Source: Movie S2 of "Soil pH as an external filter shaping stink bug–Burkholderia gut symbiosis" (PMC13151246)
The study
The authors ask whether soil pH affects how stink bugs acquire their Burkholderia gut symbionts from soil, using field surveys, infection tests, and observation of bacteria in culture and in the insect gut.

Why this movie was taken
It is part of the in vivo observations. GFP-labelled symbiont strain RPE64 (Caballeronia insecticola) was mixed with phosphate buffer, here at pH 7.5, held at 25 °C for 1 h, then fed to 2nd instar nymphs of the bean bug Riptortus pedestris. Six hours later the midgut was dissected, placed under a coverslip and imaged by laser scanning confocal microscopy. Green is GFP-labelled bacteria; the grey image shows gut tissue. The caption for Movie S2 places the view in the midgut third section (M3). Single panel, 28 frames; no clock or scale bar is visible, and the frame interval is not stated.

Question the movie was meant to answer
Where are the bacteria in the dissected gut after this pH treatment, and how do they behave there?

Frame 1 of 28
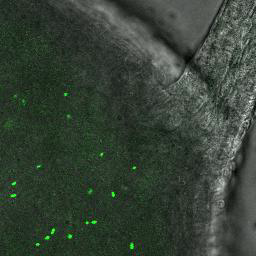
The midgut of a young bean bug is caught here early in symbiont acquisition, with ingested *Caballeronia insecticola* RPE64 still scattered as single cells in its third section, M3. The swollen sac filling most of the view is probably M3, bounded by a thin gut wall and narrowing toward a slender tube. That tube could be the constricted region that leads through M4B to M4, though the frame alone cannot exclude another gut segment.

In other work on *Riptortus*, food fluid stops at this constriction, while symbionts cross its mucus-filled channel, about a micrometre wide, by flagellar swimming and then colonise the M4 crypts, where they support host growth. Cells past the constriction have been seen 2–4 h after feeding (PMC12820085), and nearly all insects had M4 colonised by 8 h (PMC13689054). M3 is therefore the staging area, and motility is the entry ticket. The experiment asks whether an hour at pH 7.5 before feeding changes where the bacteria get to and how they move. Reduced swimming would be one plausible way for pH to limit infection.

Six hours after feeding, about eighteen GFP-labelled cells or small clusters lie within the sac, several rod-like and a few close together, with fainter ones probably outside the focal plane. None is evident in the narrow tube or its junction. At an age when successful symbionts can already have crossed, these have reached M3 without visible entry into the passage, but one optical plane cannot rule out cells elsewhere, and a still frame cannot show whether these swim.

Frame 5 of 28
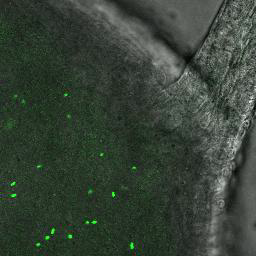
The bacteria in M3 are not swimming over this interval: every GFP-labelled cell I can follow keeps its place, and neighbouring cells keep their spacing. Rod-like cells also largely hold their orientation, with only small wobbles and brightness flickers. The gut wall is equally still, so neither peristalsis nor flow is carrying them.

Flagellated bacteria typically swim many body lengths per second, so idle flagella, or flagella that have been lost, could explain this. But non-swimming cells in watery fluid should still drift by Brownian motion. Unless the frames are very closely spaced, the near-absence of drift suggests that the cells are also held, probably by viscous gut contents or by adhesion to the lining. Retained GFP signal does not prove that they are alive or energised.

Immobility would keep these cells from reaching M4, and none has visibly entered the narrow tube. It fits a motility block after pH 7.5 exposure, but attributing it to pH requires the pH 6.5 comparison.

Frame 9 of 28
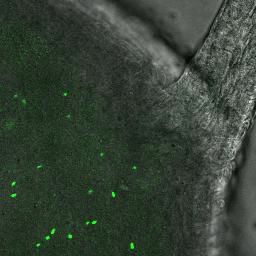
The bacteria remain parked in M3. Each GFP-labelled cell is still at its earlier site, and the close pairs keep their spacing, with no directed run, tumble or shared drift. The fainter cells change slightly in brightness and outline, but these changes come and go and are no larger than frame-to-frame flicker, so they could reflect slight rocking through the focal plane or just noise.

The set of cells is also stable: I see none arriving or leaving. A swimming subpopulation would be expected to cross this optical plane now and then, although very fast cells, or cells at other depths, could be missed. The longer stillness modestly strengthens the case that the cells are held in place as well as not swimming, but it cannot separate viscous contents from attachment to the lining. The narrow tube still shows no labelled cells, so there is no visible progress toward M4.

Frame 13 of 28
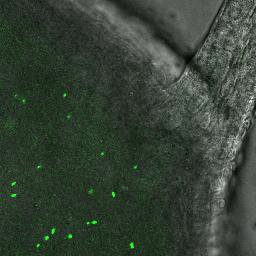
The symbionts still make no headway in M3. All the GFP-labelled cells I can follow stay within about a cell length of their earlier sites, and none swims off, arrives or enters the narrow tube. A few of the dimmer cells are displaced by a fraction of a cell length, in differing directions, while several bright rods and the gut wall stay fixed. These offsets barely exceed the flicker. If they are real, the lack of a shared direction argues against flow or tissue drift and would fit weak, confined Brownian jiggling rather than flagellar propulsion, which would carry a cell away from its site.

Such jiggling would suggest that some cells sit in a viscous or gel-like lumen while the steadiest are more firmly held, perhaps by adhesion. However, dim cells are also harder to locate precisely, so this difference remains tentative.

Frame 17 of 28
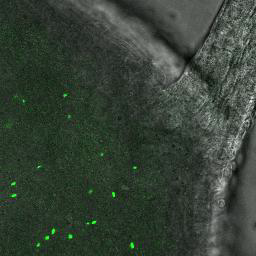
The bacteria in M3 remain trapped where they were, rocking at most. Every GFP-labelled cell can be matched to its earlier site, the close pairs keep their spacing, and none has entered the narrow tube. The faintest cell of the upper pair, however, has lost about a third of its early signal and is now a smear, while its neighbour is no dimmer. Fading this selective is not explained by uniform bleaching alone; slow sinking out of focus or loss of GFP from that one cell could cause it.

One short rod in the upper group seems to tilt from upright toward lying flat without leaving its place. Another nearby alternates between a compact spot and a short rod, which is no more than flicker or slight tipping through focus. If the tilt is real, that cell can pivot but not travel, as expected from thermal motion in a viscous lumen or from loose attachment at one point. A cell tethered by a working flagellum would typically spin repeatedly. I see no such rotation, although sparse sampling could hide it. The interval therefore adds weak support for confinement without propulsion, but still does not show whether pH caused it.

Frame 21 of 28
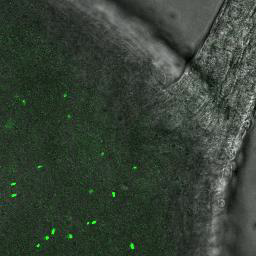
The symbionts stay confined in M3, with no sign of propulsion. Every GFP-labelled cell I can follow is still at its site, the close pairs keep their spacing, and the narrow tube has no visible labelled cells. The short rod in the upper group that had seemed to tip flat now looks compact and closer to upright again, at the same spot. Its earlier tilt was therefore not a lasting reorientation: it is either reversible rocking or flicker in a small, dim cell.

If it is rocking, back-and-forth pivoting without travel fits thermal motion of a loosely held cell better than flagellar rotation, which would be expected to keep turning it. The brighter rods hold their angles more steadily, which is compatible with firmer attachment but also with simply being easier to locate. Dissection and coverslip mounting could also suppress swimming, so pH remains only one possible cause without the pH 6.5 comparison.

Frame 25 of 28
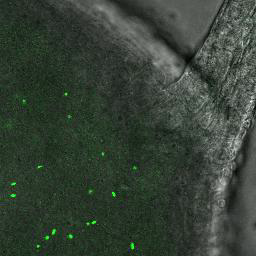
The symbionts remain caught in M3, but several make small, independent adjustments. None makes a swimming run or has visibly entered the narrow tube. One compact cell in the upper group edges about a quarter of a cell length toward the nearby gut wall over the last few frames, while its closest neighbour stays put. The lowest cell of the three-cell chain has meanwhile eased slightly away from the other two. The tube and its junction with the sac have crept about a tenth of a cell length since the start, carrying many cells a little the same way, but these two cells move in other directions. Tissue creep therefore cannot account for them, and they are far too slight for swimming runs; slow thermal wandering in a viscous lumen is the likelier reading.

One bright rod near the middle of the group leans from upright to slightly oblique and keeps that lean in the latest two frames. This slightly weakens my earlier contrast between steady bright rods and rocking dim ones: some bright cells may be only loosely held too. The faintest member of the upper pair has now sunk to about half its early signal and is barely distinguishable, although its neighbour has not faded. None of these changes shows flagellar propulsion, nor reveals whether pH stopped it.

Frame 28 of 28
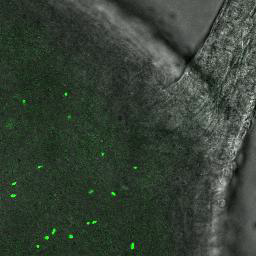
The symbionts finish the movie still confined to M3, pivoting or edging slightly at most. None makes a swimming run or has visibly entered the narrow tube. The bright rod that had begun to lean near the middle of the group keeps turning the same way through the final frames, reaching about 40° from its earlier upright angle without leaving its site. It also looks shorter as it turns, so it is probably tipping out of the focal plane as well. A turn that builds over successive frames is unlikely to be flicker; it suggests that this cell's hold has loosened, with thermal motion the simplest driver, though a brief weak flagellar push cannot be excluded. A dimmer neighbour nearer the tube also looks like a short, flat rod in the last frame, but its outline has varied throughout, so that is probably flicker.

Other cells are not perfectly fixed. The lowest of the three-cell chain ends about a third of a cell length from where it began, a little farther from its companions, and the faintest member of the upper pair can no longer be distinguished.

Across the movie, then, no cell makes a swimming run. This fits the idea that loss of motility after pH 7.5 exposure strands symbionts before the passage to M4. It does not show whether flagella are absent or merely idle, whether the cells are alive, or whether viscous contents or adhesion holds them. Only a pH 6.5 comparison in the same region can link the stillness to pH.

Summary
In *Riptortus*, other work shows that swallowed symbionts pass through M3, then swim by flagella through a narrow, mucus-filled passage into M4B and on to the M4 crypts. Some cross within 2–4 h of feeding (PMC12820085). This movie samples that journey at about 6 h. With no clock, only frame numbers give time.

In frame 1, about eighteen GFP-labelled *C. insecticola* cells or small clusters lie in the sac that is probably M3. Through frame 28 none makes a swimming run or visibly enters the adjoining narrow tube, which may or may not be the passage. There is no peristalsis; the tube and its junction with the sac only creep by about a tenth of a cell length.

Most cells shift by fractions of a cell length. The largest clear changes are a bright rod that turns about 40° over frames 23–28, the lowest cell of a three-cell chain that moves about a third of a cell length, and the faintest member of the upper pair, which dims from about frame 14 and cannot be distinguished by frame 28. Confinement by viscous contents or adhesion, without propulsion, is the likeliest reading.

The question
Partly answered. Location is fairly clear: labelled bacteria are scattered in the sac the caption places as M3, with none visible in the attached tube (frames 1, 9, 17, 21 and 28). Other depths and M4 itself are not shown. Behaviour is clear within limits: the cells stay within a fraction of a cell length of their sites from frame 1 to 28, with slight rocking and no swimming. Fast cells could be missed because the frame interval is unknown.

Whether pH 7.5 caused this is not answered. The companion pH 6.5 movie, captioned as M4B, shows dense labelled bacteria along a narrow lumen, rearranging from frame to frame much more than here. That agrees with the proposed effect: those bacteria are past the constriction and moving. But it is another gut and another region, with no stated interval, so it is not a matched control, and cells lagging in M3 might also stay still after pH 6.5. In other work, untreated *C. insecticola* were often concentrated near the constriction at 12–20 h (PMC13689054). Matched views of M3 at both pH values, replicate guts, and checks of viability and flagella are needed.

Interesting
1. Many cells end slightly nearer the tube, and the tube and junction shift the same way by a similar or larger amount. This is therefore more likely slow settling of the dissected tissue than flow of the contents past a fixed wall. Confidence is moderate, as the shift is small. Tracking inert beads alongside the bacteria and the wall over longer, timed recordings would test it.

2. One bright rod, upright for over twenty frames, then turns steadily in one direction while staying in place and appearing shorter. Its hold may have loosened, or it may be tipping out of the plane; weak flagellar activity is not excluded. Confidence is moderate for the turn, low for the cause. Smaller tilts in dim cells could be flicker. High-speed imaging of wild-type, flagella-less and killed cells would separate thermal rocking from flagellar activity.

3. One faint cell fades to near background while its close neighbour does not, and a diffuse signal fills parts of the sac. Uniform bleaching alone does not explain the fading; movement out of focus or GFP loss from a damaged cell could. The haze could be autofluorescence, out-of-focus bacteria or released GFP. Confidence is fairly high for the fading, low for any cause. Z-stacks, a viability stain and guts fed unlabelled bacteria would help.

